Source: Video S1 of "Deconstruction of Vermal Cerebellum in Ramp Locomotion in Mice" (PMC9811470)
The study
The authors use a head-mounted miniature microscope to image neurons in the superficial cerebellar vermis (lobule V) of freely moving adult male C57BL/6 mice, and ask how they behave as the animal walks on flat ground and on slopes.

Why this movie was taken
It is the basic demonstration of the imaging in a behaving mouse. Left: camera view of the L-maze, with a long horizontal arm (80 cm) holding a triangular ramp (45° base angle, 48 cm long, 24 cm high) and a shorter flat arm (40 cm). The mouse runs back and forth for food pellets placed by hand at either end. Right: calcium signal from neurons labelled with AAV-hSyn-GCaMP6s (brighter when calcium rises), mostly molecular layer interneurons, about 70 µm below the surface; probably shown as ∆F/F0. Field about 900 × 650 µm in the paper, possibly cropped here. Both were recorded at 30 frames/s; playback speed is not stated. No clock or scale bar is visible.

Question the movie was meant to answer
Can individual neurons be seen in the moving mouse, and how does their activity relate to what the mouse is doing and where it is in the maze?

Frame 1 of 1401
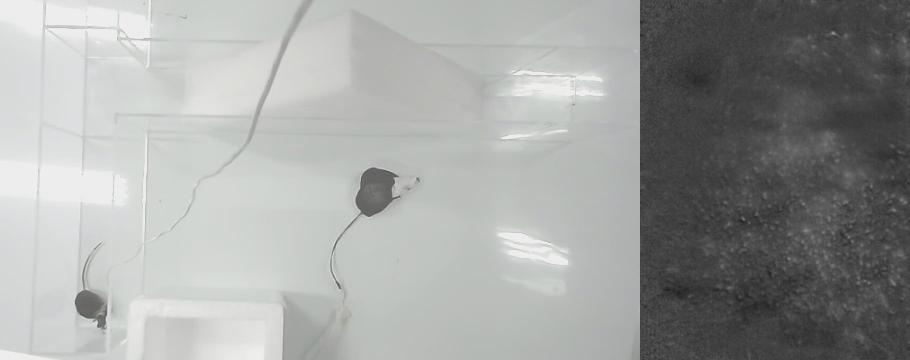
The recorded cells are mostly molecular layer interneurons of vermal lobule V, a spinocerebellar region that helps coordinate limbs and posture. From other work, mossy fibres bring limb and body signals to granule cells, whose parallel fibres excite these interneurons; glutamate spillover from climbing fibres can excite them too. The interneurons inhibit Purkinje cells and one another, shaping the timing of Purkinje output to the cerebellar nuclei. Spiking and synaptic input raise calcium and brighten GCaMP6s, which decays over roughly a second, so the signal follows bouts of activity rather than single spikes or steps. The experiment asks whether activity in individual neurons changes as the mouse walks, climbs, descends, turns or stops to eat.

At the start, the tethered mouse is at the far end of the short flat arm, near a feeding site, with its head toward the end; one frame cannot show whether it is eating. The uncabled mouse shape outside the arms is not the recorded animal. The interneurons are in a low-calcium state: many small, faint cell-sized spots crowd one part of the field over a diffuse haze, probably neuropil and out-of-focus cells, and none stands out strongly. Paired bright and dark edges on some spots suggest slight brain movement rather than calcium change.

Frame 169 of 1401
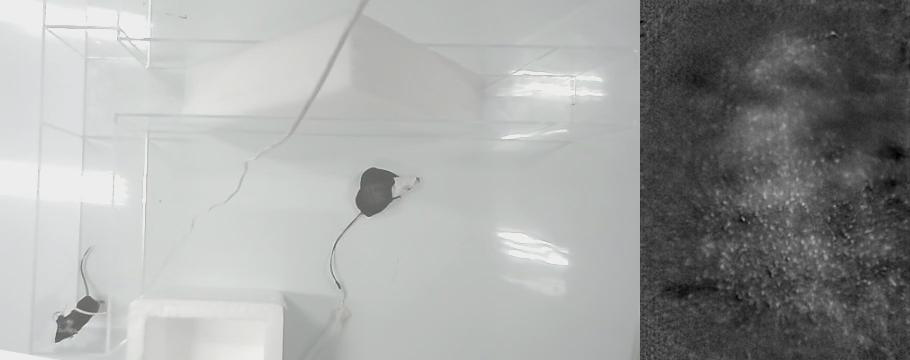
The interneurons shift from a quiet state to a broad rise in calcium as the mouse breaks out of a long stationary bout and stretches forward. For most of the interval the animal stays crouched at the end of the short arm, perhaps eating, and the GCaMP6s signal only wavers at a low level. It then swings its head to the other side of the arm, and about half a second later, if playback is real time, the rise begins as the trunk lengthens and the hindquarters stay put. Many cell bodies and the haze around them have brightened together, mostly in a band through the middle of the field.

Such a shared rise suggests common excitation, probably parallel fibres carrying limb, trunk and head signals as posture changes, perhaps with climbing-fibre spillover. Electrical coupling between interneurons, known from other work, could help synchronise them. More interneuron firing would be expected to restrain or retime Purkinje cells, which are not resolved here. The fixed grain of the cell-free margin grows by about as much as the cell bodies, so a shared change of scale in the displayed signal inflates the rise.

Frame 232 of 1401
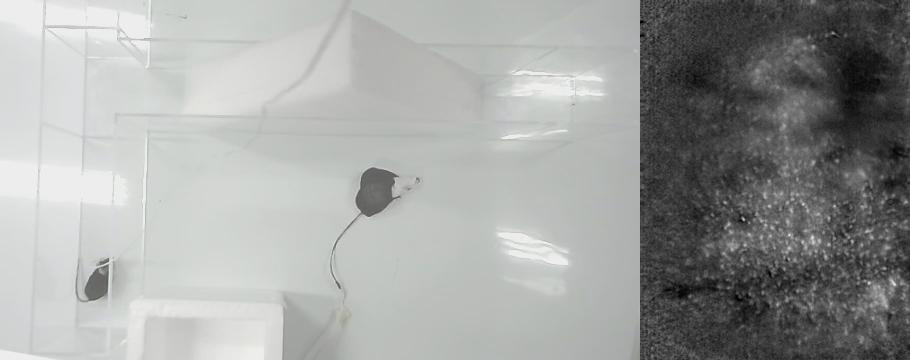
The interneurons stay active as the mouse withdraws from its stretch and starts the U-turn, but the active group changes. While the animal still leans out, nearly motionless, an arched patch at the far edge of the labelled area brightens and peaks. It weakens as the mouse pulls back and faces the arm's end, and has faded before the pivot is complete. As the body curls tightly and the head comes round toward the maze corner, a second patch beside the densely labelled cells rises and holds, as does a group at the field corner, while the central cell bodies stay about equally bright.

This staggered order fits local groups receiving different parallel-fibre input as neck, trunk and limb signals change, with mutual inhibition perhaps sharpening the differences. It suggests that the shared excitation proposed earlier is only part of the explanation. A broad area beside the first patch darkens within about 0.3 s, if playback is real time, as the mouse pulls back, and stays dark. Its smooth, cell-free look and its coupling to a fast body movement suggest a focus, tilt or blood-volume change, or lower neuropil calcium, rather than silenced individual neurons.

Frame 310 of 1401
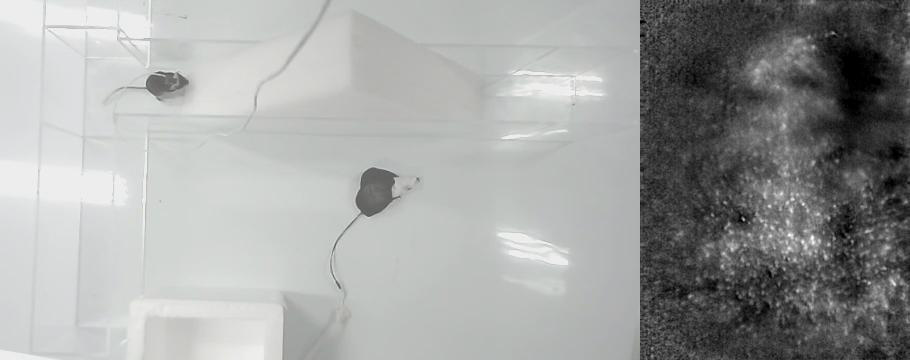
The interneurons reach a stronger, shared calcium rise during the run to the corner, then slightly quieten as the mouse slows at the foot of the ramp. The animal walks quickly up the short arm, and around its arrival at the corner the densely labelled cell bodies are at their brightest, with the second patch beside them still bright. As it rounds the bend and shortens its pace, that patch fades, while a central cluster dims only a little and remains active.

Brisk stepping and turning probably increase mossy-fibre drive, and so parallel-fibre excitation, which eases as the limbs slow. GCaMP6s decay would blur this sequence, so speed and turning cannot be separated from one pass. The persistent cluster may receive different input or carry slowly decaying calcium.

The smooth dark area deepens as the cells brighten, until it is almost black, and lightens a little as the mouse slows before darkening again. It largely moves opposite to the cells, and the grain of the cell-free margin grows with them, so a shared scale, focus or blood-volume change remains plausible. The mouse has not clearly begun climbing, so none of this can yet be attributed to slope.

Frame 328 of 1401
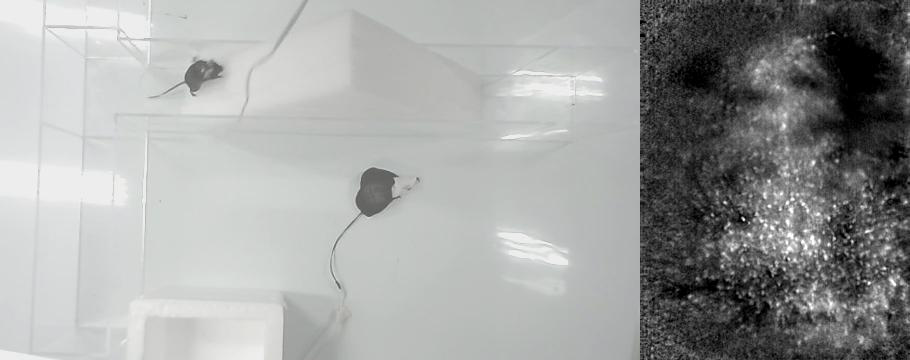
The central interneurons appear to be recruited again as the mouse sets off from the foot of the ramp and starts onto its lower slope. The animal almost stops at first, and their GCaMP6s signal stays moderate. As it begins to creep forward, the same cell bodies brighten, then climb further as the body advances and twists to one side. A looser group near the field edge rises with them, while the second patch beside the cluster does not follow.

The rise falls within about 0.5 s of stepping off, if playback is real time, so it probably includes fresh parallel-fibre input, not just slowly decaying calcium. Stepping off, limb loading, body tilt and head turning coincide, so slope is not yet separable from starting to move. The cells keep their positions, which argues against sideways brain movement as the main cause. However, the grain of the cell-free margin grows by about the same fraction as the cell bodies, and dark areas deepen at the same time. The size of the rise is therefore uncertain; the patch that fails to follow is better evidence that activity was selective.

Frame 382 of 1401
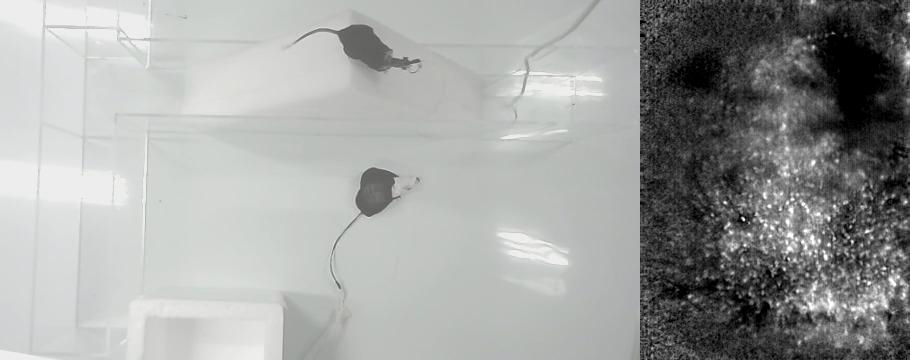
The balance among interneuron groups shifts as the mouse climbs the ramp and tips over its crest. During the quick ascent, the arched group beside the smooth dark area reaches its strongest GCaMP6s signal of the climb while the central cluster stays bright. The animal slows with its nose at the crest; as the head and forelimbs then pass over, the arched group fades within about 0.4 s, if playback is real time. At the same moment a patch on the opposite side of the central cluster and a group toward the field corner brighten. Both are still strengthening as the trunk points downslope, while the central cells have dimmed only slightly.

This handover could reflect changing parallel-fibre input. Climbing loads the propelling hindlimbs, whereas cresting pitches the head and body down and shifts weight toward braking forelimbs. If so, different interneurons would retime Purkinje output in each phase. However, a second smooth, cell-free patch, across the field from the first, darkens in the same step. A tilt of the brain or focal plane when the head pitches could therefore explain part of the switch. One pass cannot separate slope from speed and head movement.

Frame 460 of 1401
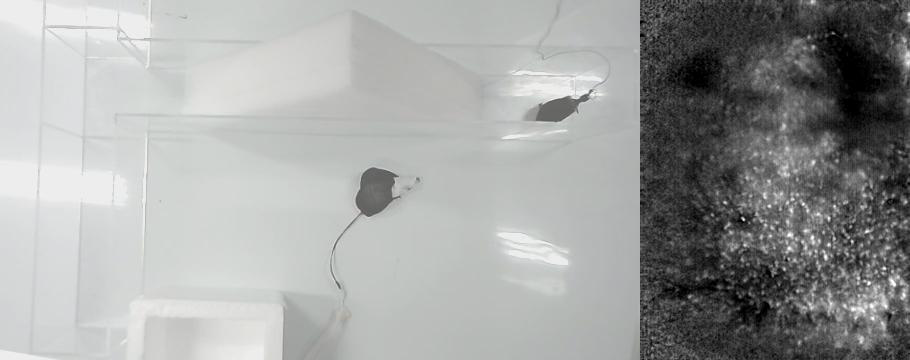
The interneurons stay active through the descent, then drift back toward a lower-calcium state once the mouse is on flat ground. While the animal walks down the slope, the central cell bodies remain bright, and a group beside them near the field margin becomes prominent and holds. Both begin to fade as the body leaves the ramp, and have dimmed clearly by the time the animal slows and angles its head across the arm.

Descent probably sustains parallel-fibre drive through braking forelimbs and downward pitch, which interneurons could use to time Purkinje output. The fade starts while the mouse is still covering ground quickly on the flat, which suggests that activity here does not simply track speed, although the overhead view shortens apparent movement on the ramp and GCaMP6s lags firing.

The smooth dark area also lightens toward the end. Because bright and dark regions lose contrast together, a focus or blood-volume change may contribute to the apparent quietening.

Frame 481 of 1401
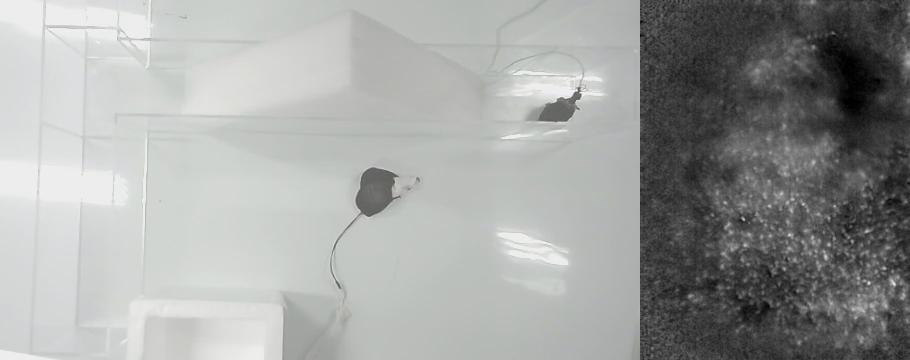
The interneurons keep quietening as the mouse stops on the flat beyond the ramp. The animal barely advances: it draws its stretched body into a compact crouch and turns its head toward the side of the arm. Over the same 21 frames, about 0.7 s if playback is real time, the GCaMP6s signal falls progressively across the central cell bodies and the group near the field margin, which loses its earlier prominence.

Unlike during the U-turn and cresting, no other group clearly brightens in their place. This fits a general withdrawal of parallel-fibre drive as stepping and limb loading stop, with residual calcium decaying, better than a handover between groups. The head turn alone does not recruit them visibly here, so earlier turn-related rises probably needed whole-body movement as well.

The large smooth dark area stays nearly black until the end, when it begins to lighten. Grain in the cell-free margin weakens by about as much as the cell bodies do, so a shared change of scale exaggerates the decline.

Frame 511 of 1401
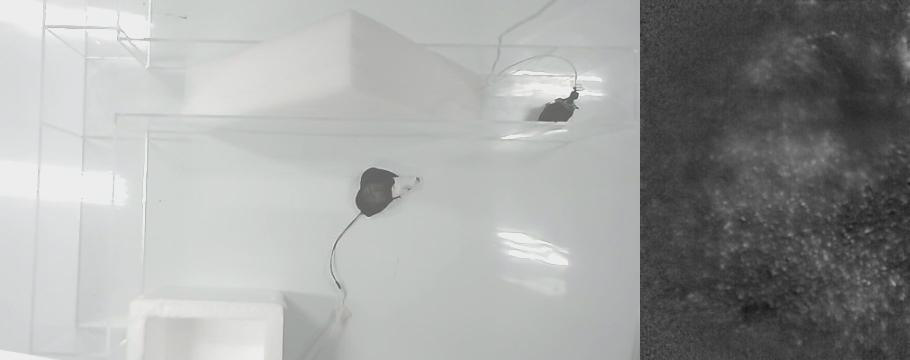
The interneurons settle close to a low-calcium state while the mouse holds its crouch on the flat beyond the ramp, making only slight head adjustments. Over 30 frames, about 1 s if playback is real time, the GCaMP6s signal sinks smoothly across the central cell bodies and the group near the field margin, leaving a faint residual band. A gradual, shared decline on this timescale fits parallel-fibre drive having eased when stepping stopped, with residual calcium then being cleared and the indicator decaying.

The quietening is not quite universal. A small diffuse patch at the field edge, beyond the smooth dark area, brightens early and stays bright while the rest fades. It may be local neuropil or interneurons receiving postural or head input, but a slight tissue shift at the edge could also produce it.

The smooth dark area lightens, fastest at the start, and paired edges soften. Brain position or focus is therefore probably returning toward baseline too, so not all the lost contrast is calcium.

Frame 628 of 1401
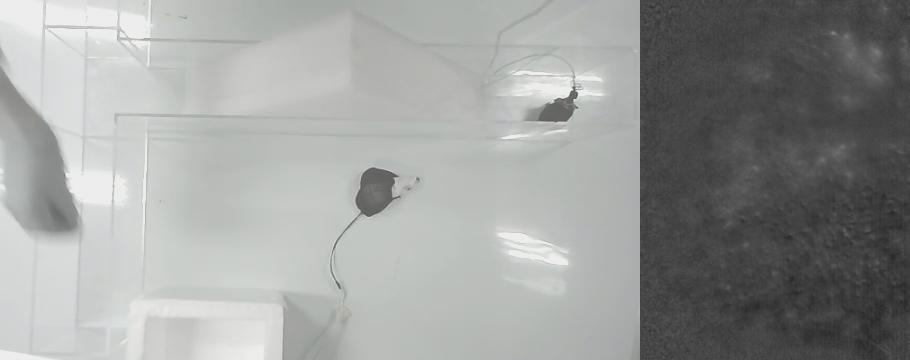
The interneurons fall to an even lower calcium level while the mouse holds its crouch, so the previous note called the low state too early. Through most of the interval, GCaMP6s keeps fading across the densely labelled cell bodies until few stand out individually and only a faint, diffuse central band remains. A decline lasting seconds is slow for indicator decay alone, so firing is probably still tapering, though settling focus could contribute, as paired edges also soften.

Meanwhile the tissue that formed the smooth dark area during locomotion becomes the brightest part of the field. It brightens early in the crouch, eases, then brightens more strongly and is partly dimmed by the end. The animal shows no step or obvious posture change, so this does not require locomotion. Small forelimb, jaw or head movements, perhaps during eating, could provide local parallel-fibre drive. Because this tissue swings opposite to the main population, release from inhibition, or a slow focus or blood-volume change, is equally possible.

The experimenter's hand appears beside the short arm, probably to place a pellet, only after this patch has peaked. The mouse has not visibly responded.

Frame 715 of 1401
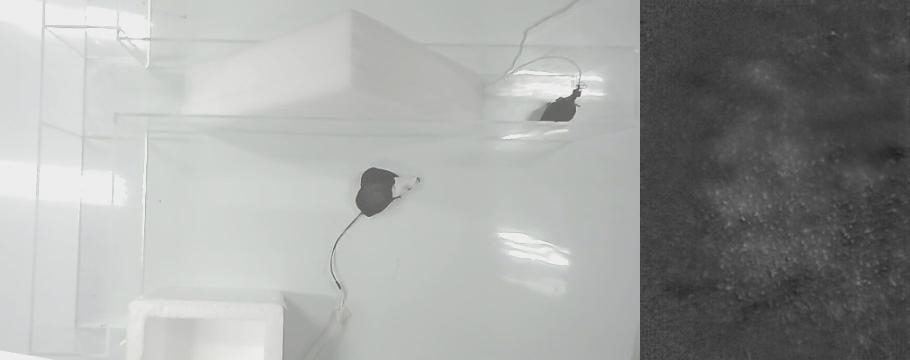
The interneurons switch from local activity to a broad recruitment of the densely labelled cell bodies, before the mouse takes a step. The patch occupying the former smooth dark area first brightens again while the experimenter's hand is at the short arm. It then fades, along with the weak central band, as the hand withdraws.

After the hand has gone, many separate cell bodies brighten progressively over roughly 1 s, if playback is real time, while the patch is almost lost. The mouse is still crouched, but its outline and tether shift slightly toward the end, suggesting a head or weight adjustment. Such postural signals, or motor commands preparing a turn, could supply parallel-fibre drive; arousal by the hand is also possible, though the delay argues against a simple immediate response.

Dark patches and paired edges sharpen too, as when the mouse first stretched out of its opening crouch, so brain movement or refocusing probably exaggerates the rise. The renewed opposition between the patch and the cell bodies suggests that both share one cause, neuronal or optical.

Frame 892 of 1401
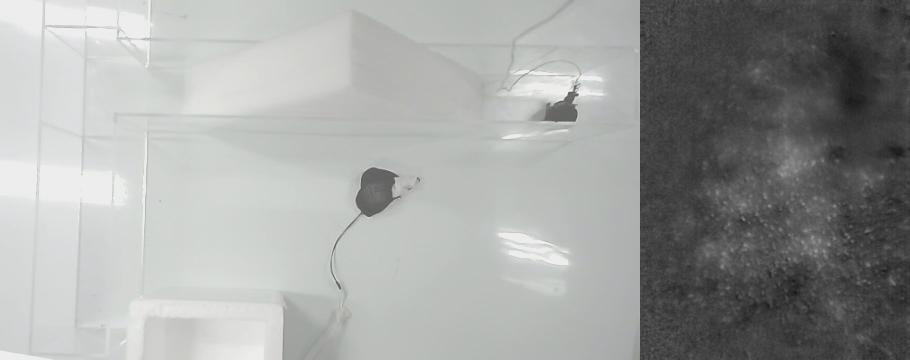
The interneurons pass through two bouts of activity separated by a quiet spell, without the mouse taking a step. The earlier rise first strengthens, with a diffuse patch beside the densely labelled cells joining in. Both then fade over about 2 s, if playback is real time, as the animal swings its head toward the arm's end. Once the head has swung back, the same patch and many of the same cell bodies recover progressively, and by this frame, with the body drawn in compactly, they are close to their brightest of the interval.

Reuse of the same groups suggests a recurring parallel-fibre input, perhaps from neck, trunk or forelimb activity in this posture, possibly while eating. No departure follows the first bout, which weakens the earlier idea that it was preparing a turn.

The smooth dark area deepens with both bouts, more in the second, and lightens in the quiet spell between them. It therefore moves opposite to the cells with no obvious delay. That is easier to explain by a head-linked brain shift, refocusing or linked neuronal inhibition than by a blood-volume change lagging activity by a second or more, and it could exaggerate both bouts.

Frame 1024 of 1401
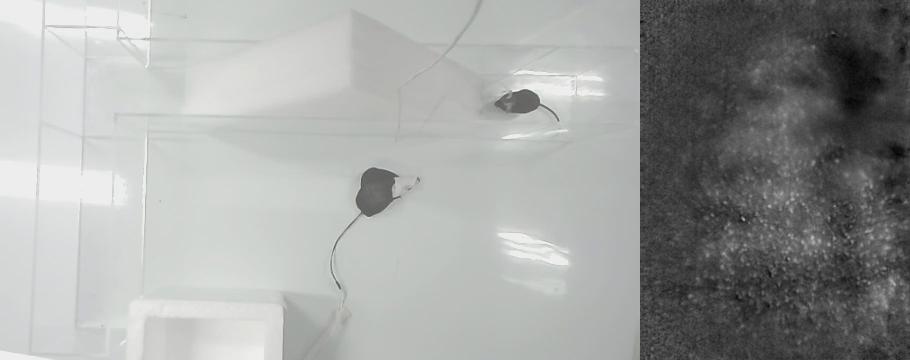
The interneurons let the crouched bout die away, then are recruited broadly as the mouse turns and heads back toward the ramp. The diffuse patch and densely labelled cells fade while the animal shifts its body at the end of the flat. A small neighbouring patch emerges during this decline and outlasts it. Since a quiet spell separates this bout from departure, it was probably not preparation for the turn.

Within about 0.7 s of that quiet state, if playback is real time, the mouse has swung round and many cell bodies have brightened. As it stretches out and advances, they strengthen, and a group at the field corner becomes prominent. The diffuse patch recovers only partly, so the active population differs from that of the crouch.

This repeats the rise seen at the first turn, supporting whole-body movement as a source of parallel-fibre drive, before any climbing. The smooth dark area and background grain strengthen too, so brain shift or display scaling probably exaggerates the rise.

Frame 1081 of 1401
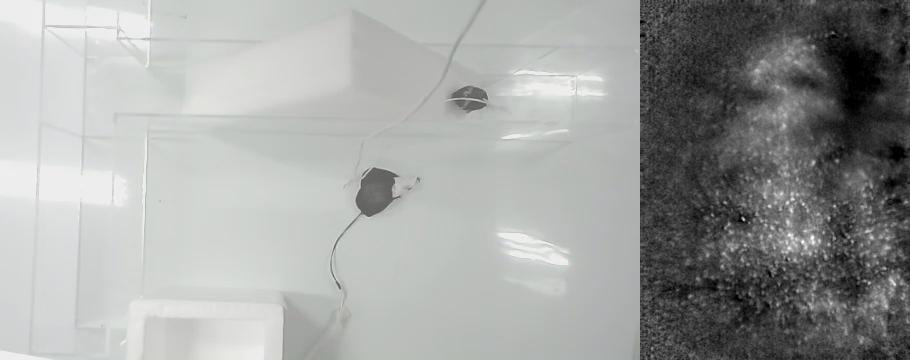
The interneurons dip in activity as the mouse hesitates at the foot of the ramp, then are recruited more strongly as it starts to climb. While the animal barely advances and shifts its head and body, GCaMP6s fades across the central cell bodies. It begins to recover as the mouse stretches forward, then rises steeply over roughly 0.6 s, if playback is real time, as the body moves onto the lower slope.

This repeats the pause-and-recruitment sequence of the first ascent, now from the opposite side, so it probably follows the action more than a particular place or heading. A looser group near the field edge, apparently the one prominent in the first climb, joins strongly, while the diffuse patch beside the central cells rises less. Parallel-fibre drive from hindlimb propulsion and upward pitch could favour this combination, although acceleration coincides with slope.

The smooth dark area and background grain weaken and strengthen with the cells, so display scaling or focus probably exaggerates the swing, but the uneven recruitment argues against a purely uniform artefact.

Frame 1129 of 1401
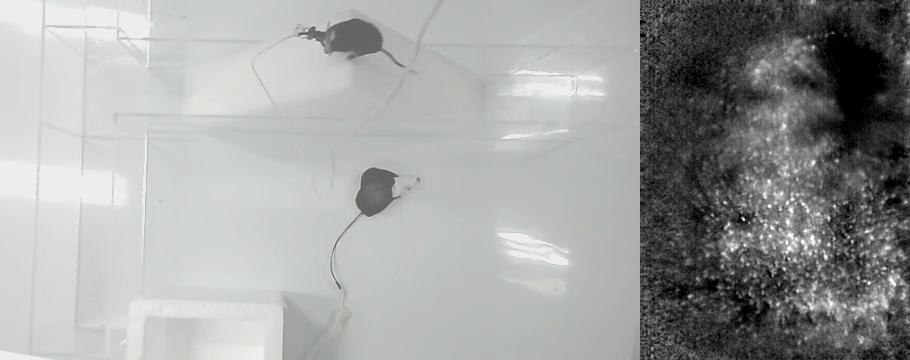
The interneurons stay strongly active through the climb, then the balance among them shifts as the mouse reaches the crest. During the steady ascent, GCaMP6s rises further across many central cell bodies, and the arched patch beside the smooth dark area brightens too. The animal nearly pauses at the top, then stretches its head and forelimbs over. By then the arched patch has eased, while many cells toward the opposite field corner strengthen, spreading activity more evenly.

This repeats the handover at the first crest, although the mouse now faces the other way: the same areas lose and gain signal, again within about 0.4 s, if playback is real time. The switch therefore goes with tipping over the crest rather than with heading. It is consistent with parallel-fibre input changing as hindlimb propulsion gives way to forelimb loading and the head pitches down, so that different interneurons adjust Purkinje timing.

The cell-free patch across the field darkens and the field edge brightens in the same step, as at the first crest. A reproducible tilt of brain or focal plane with head pitch could therefore contribute to the redistribution as well as to the contrast.

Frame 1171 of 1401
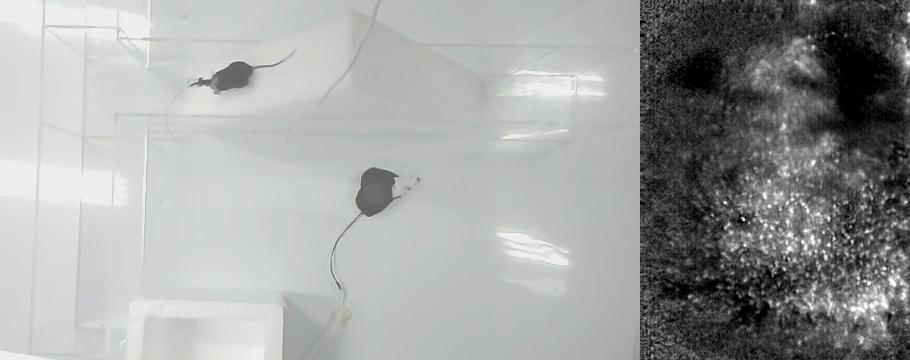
The interneurons keep up their activity as the mouse carries its hindquarters over the crest and walks steadily down almost to the foot of the ramp. GCaMP6s in the central cell bodies stays high and eases only slightly. The group toward the field corner that was favoured at the crest strengthens further, and is among the strongest by the end.

Activity was also sustained in the first descent, which faced the opposite way, with the same corner group prominent, so it probably goes with the action more than with heading. Repeated forelimb braking and downward pitch could maintain parallel-fibre drive, letting these cells keep adjusting Purkinje timing, though indicator decay may smooth over step-by-step changes.

The second smooth, cell-free dark patch, across from the first, deepens as it did in the first descent, while the field edge beyond the first brightens. With the cells holding position, a posture-linked focal-plane tilt or a local blood-volume change seems likelier than neuronal silencing.

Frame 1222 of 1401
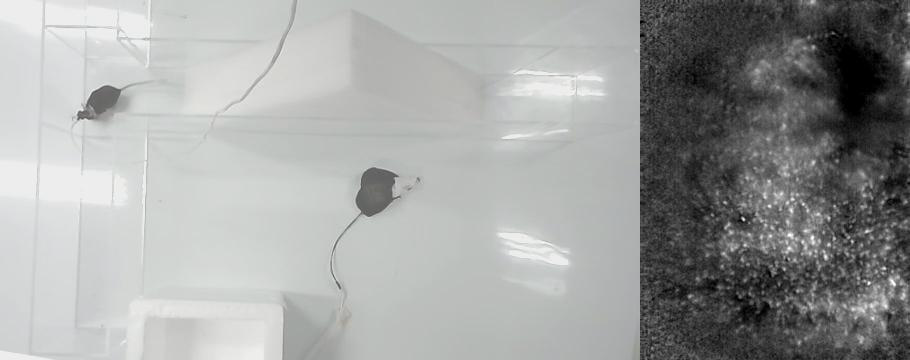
The interneurons lose some activity as the mouse leaves the ramp and turns into the corner, although it keeps moving. GCaMP6s eases slightly across the central cell bodies as the animal steps onto the flat, then falls a little more as it advances and bends toward the short arm. The group toward the field corner first strengthens to a peak at the foot of the ramp, then fades too, with no obvious replacement.

A similar fade followed the first descent, which supports parallel-fibre drive easing once forelimb braking and downward pitch end, with calcium decay delaying the visible drop. The central cells settle near the level they had on the flat around this same corner on the outbound run. The change in direction, a rise then and a fall now, therefore comes mainly from where the mouse had just been. Higher signal on the slope than on the flat fits heavier limb loading or effort, but posture and head pitch differ too.

The second dark patch lightens considerably while the first persists, and background grain weakens, so local focus or blood-volume change and display scaling probably exaggerate the decline.

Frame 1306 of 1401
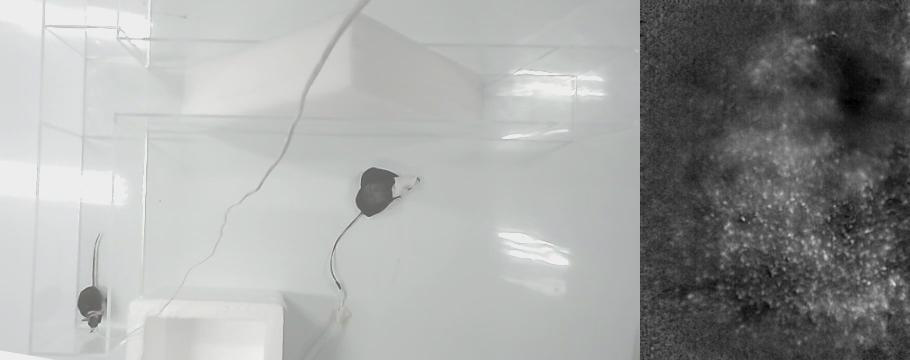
The interneurons stay active as the mouse completes the corner and runs down the flat short arm, then quieten once it stops near the feeding end. As the body straightens out of the bend, the group toward the field corner and the second patch beside the central cells brighten modestly within about 0.5 s, if playback is real time. The central cell bodies hold roughly the level they had in the bend. The fade at the corner was therefore not the start of lasting quiet.

The outbound run along this arm, in the opposite direction, held the central cells at about the same level, below that on the ramp. Brisk stepping on the flat can thus probably sustain these cells without slope or a particular heading. The signal holds until the animal brakes, then falls broadly over roughly 1 s while it crouches, at about the same delay after stopping as beyond the ramp. This fits parallel-fibre drive ending, followed by calcium clearance.

The second dark patch and background grain return slightly during the run and weaken after it, so movement-linked focus or blood-volume change and display scaling probably exaggerate the swing.

